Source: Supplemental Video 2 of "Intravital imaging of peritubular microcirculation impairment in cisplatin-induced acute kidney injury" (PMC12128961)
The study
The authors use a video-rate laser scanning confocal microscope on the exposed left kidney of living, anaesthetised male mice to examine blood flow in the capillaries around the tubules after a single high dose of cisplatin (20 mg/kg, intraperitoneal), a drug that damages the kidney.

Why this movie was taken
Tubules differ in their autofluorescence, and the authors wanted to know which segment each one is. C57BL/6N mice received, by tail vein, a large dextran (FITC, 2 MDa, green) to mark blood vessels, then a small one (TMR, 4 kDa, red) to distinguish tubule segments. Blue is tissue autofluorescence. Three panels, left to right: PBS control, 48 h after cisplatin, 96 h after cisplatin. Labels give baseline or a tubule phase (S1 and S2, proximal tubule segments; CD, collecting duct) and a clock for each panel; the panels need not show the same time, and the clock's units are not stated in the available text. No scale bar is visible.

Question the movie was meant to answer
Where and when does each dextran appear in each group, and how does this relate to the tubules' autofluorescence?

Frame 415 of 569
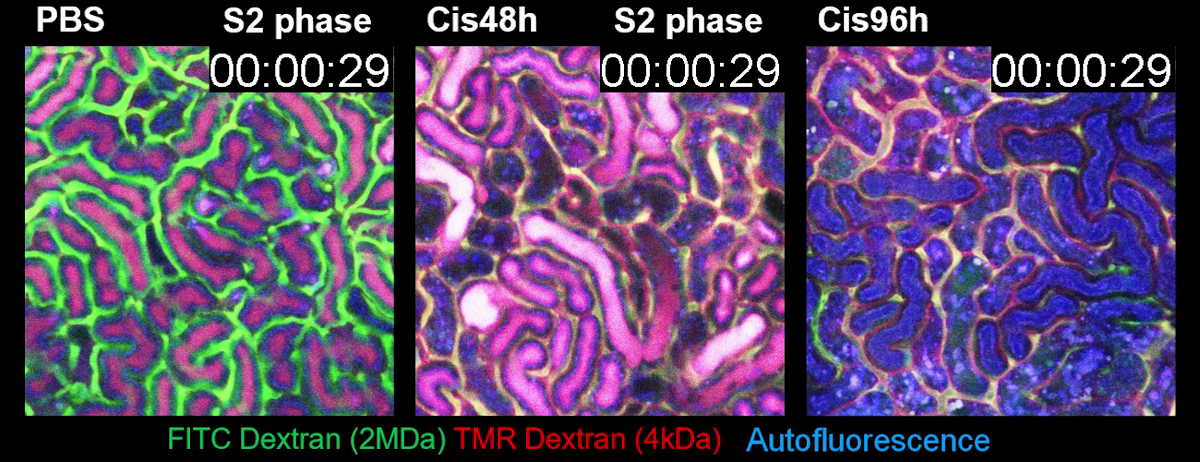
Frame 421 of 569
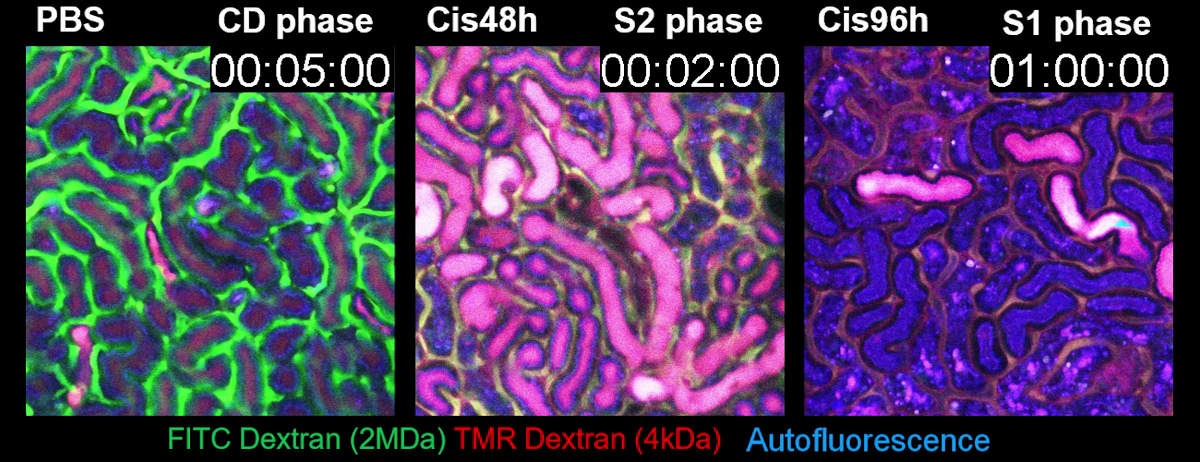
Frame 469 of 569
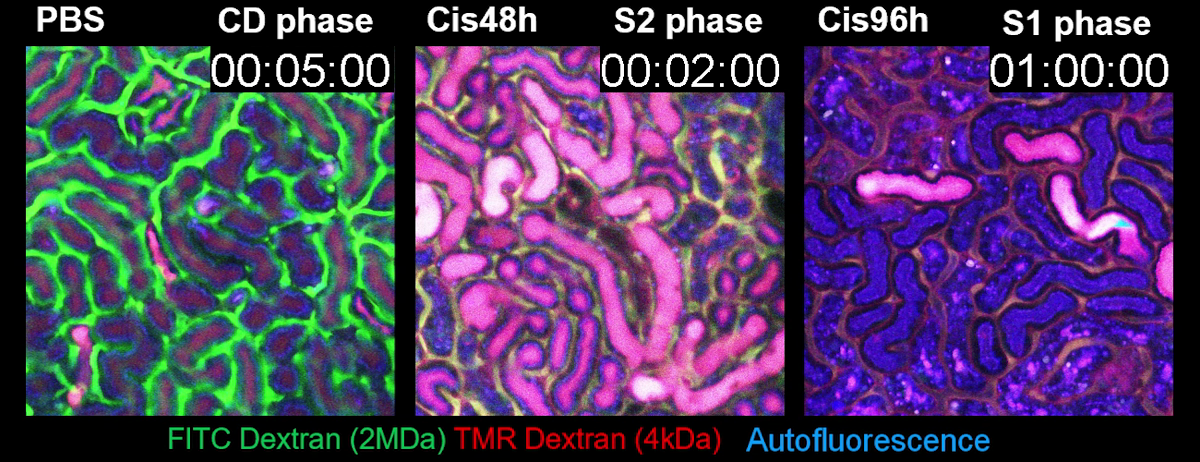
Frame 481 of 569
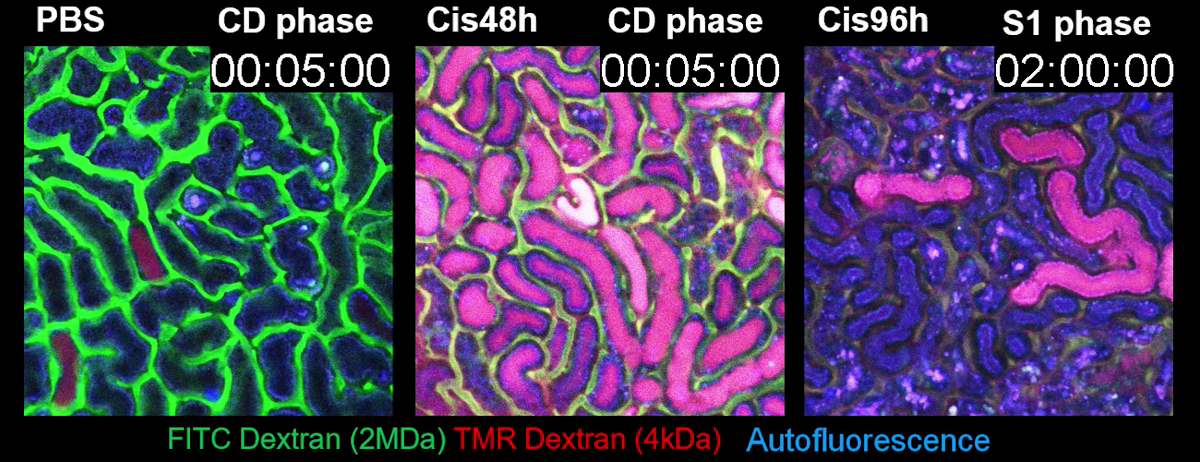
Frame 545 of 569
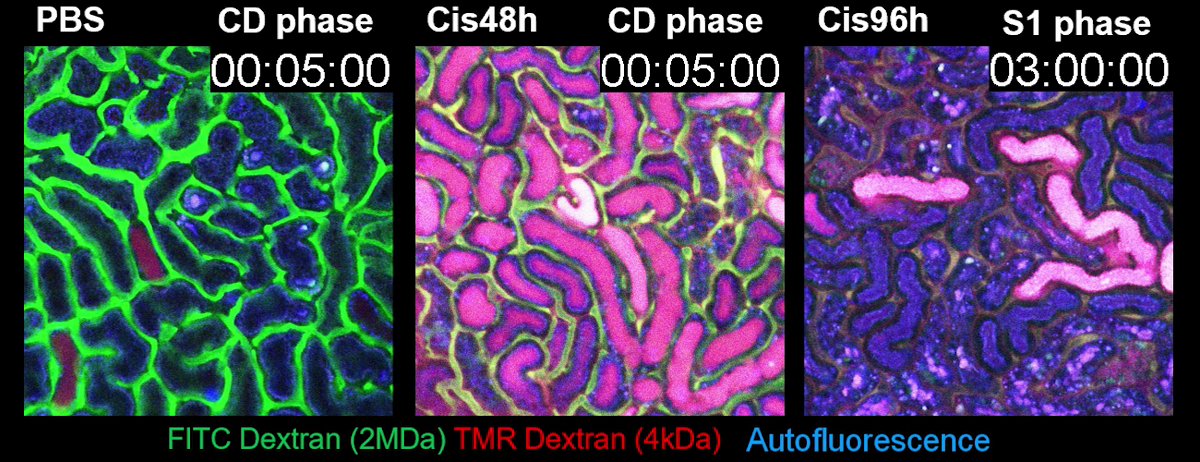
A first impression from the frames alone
A TMR-poor body with FITC-channel and autofluorescence signal sits at the leading end of a stalled filtrate column, then is gone when the next limb fills. Seen: at 1 h, the smooth 96 h tubule is intensely filled, and a small streak at its downstream end has FITC-channel and autofluorescence-channel signal but little TMR. It lies about where the tracer stops and the next limb is still empty. At 2 h and 3 h the streak is not evident and TMR continues around the bend into that limb. Inference: this could be a cast or cell-debris plug that briefly held back filtrate, or FITC-labelled dextran fragments concentrated at the column front. A passing plug would explain stop-and-go emptying of single nephrons. The main alternative is technical: saturation or overflow of the TMR channel at the brightest point could produce the same look, and a depth change could remove the object.

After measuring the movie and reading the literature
Apparent plug in kidney tubule is probably artefact
A small cyan patch that looks like a plug in one tracer-filled tubule of a cisplatin-injured kidney is most likely a gap in the red channel at the brightest spot of one image, and the tracer already reached past it.

Raw 1 h channels, which would decide this, are not available. Everything below concerns one patch in one tubule in one still image.

In the kidney examined 96 h after cisplatin, few tubules take up the small red dextran. One hour after injection a winding tubule near the right edge is brilliantly filled, and just past its bend is a small cyan patch: green and blue persist while red disappears. The first reader suggested a cast or debris plug at the front of a stalled filtrate column.

The patch is there: about 17 by 9 pixels, core red 59, green 242, blue 247. The image is held for frames 420-479. By 2 h and 3 h the spot is ordinarily red and the next limb has filled.

It is not at the leading end. Bright tracer continues about 27 rows beyond it, near 30 um on my scale estimate. Whatever the patch is, it had not stopped the tracer.

Nor does it look like a body. It holds 14 of the tubule's 15 pixels with green at or above 248, and red, which otherwise rises with green, collapses there. Red inside is no higher than in a tubule without tracer (59 against 72). Its base is horizontal, at row 226 within about 0.3 pixel in 14 of 14 columns, the flattest of 244 comparable red edges in that panel. The microscope uses photomultipliers and scans x with a polygon mirror, so that base probably lies along the fast scan line.

Several measurements go against a simple overload. Only 14 of the 82 patch pixels reach green 248, and 181 tubule pixels at green 230 or more lie outside it with normal red. The border has no single green level. Equally bright 48 h tubules show no gap, though display scaling may differ. Green in the patch slightly exceeds its upstream plateau. A similarly flat edge occurs once in 223 at 2 h.

I favour a red-channel detector, readout or processing fault, at about 80%; its mechanism is untested. A real body stays possible at about 13%.

The paper does not mention the patch; its figure of this experiment shows only 180 min, where it is absent. The other movies and figures opened have no filtered tracer, so repetition is untestable. Plugs that stop filtrate, and masses flushed along tubules, are known from intravital infection work, and tubular casts from fixed ischaemic kidneys. This image adds no sound example of either.

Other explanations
1. Cast or cell-debris body that excludes TMR and fluoresces in the other channels, about 13%. FOR: green reaches 255 against a 220-240 plateau upstream; no green threshold fits the border; gone at 2 h. AGAINST: flat horizontal base, no rounded or textured outline, tracer-free-level red inside a brilliant lumen, tracer already past it.
2. FITC-dextran fragments concentrated at the column front, about 2%. AGAINST: solute would not remove red, and the patch is not at the front. Green follows red in unsaturated lumen at 1 h (r 0.60) and 3 h (0.67), suggesting bleed-through, but only 0.18 at 2 h, which does not support it.
3. Display or codec-only colour clipping, about 5%. FOR: heavy display saturation. AGAINST: the patch is stable over 60 frames and larger than a chroma block.
4. Drift or focus: sideways drift is excluded; focus is open but explains only loss, not shape.

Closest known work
PMC3044688 (opened by passages), nearest for the proposed biology: intravital small dextran shows reduced then lost filtrate flow in infected rat nephrons, and a bacterial mass flushed along a tubule. Same: single-nephron filtrate tracing with a plugging or moving mass. Differs: infection, not cisplatin; the mass was filmed moving.
PMC12128961 (source, opened by passages): same experiment; late S1 filling at 96 h shown, patch not mentioned.
PMC12996993 (opened by passages): albumin-keratin casts obstruct tubule and vessel lumens after ischaemia; fixed tissue.
PMC8988037 (opened by passages): intravital kidney review warning about saturated intensities; does not show this gap.
PMC7933192 (abstract only): PMTs detect few photons per second in fast scanning.
Left as new: nothing that this image can establish.

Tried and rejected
Whole-panel seam at y 226: none. Sideways drift as cause of loss: rejected. Simple wraparound with one green threshold: does not fit. Cyan-patch scan of all main panels: this patch only in the 1 h scene; other hits are legend letters, green vessels and bright granules. Enclosed-notch scan: finds the known patch as positive control, but also gives false hits between lumens in the main movie and scattered hits in noisy Video 3, so it is weak evidence of absence. Edge-flatness control: run after review; it supports a rare edge in that panel, with legend or border hits near the panel bottom in the 48 h panel. First registration script failed, rerun as a check.

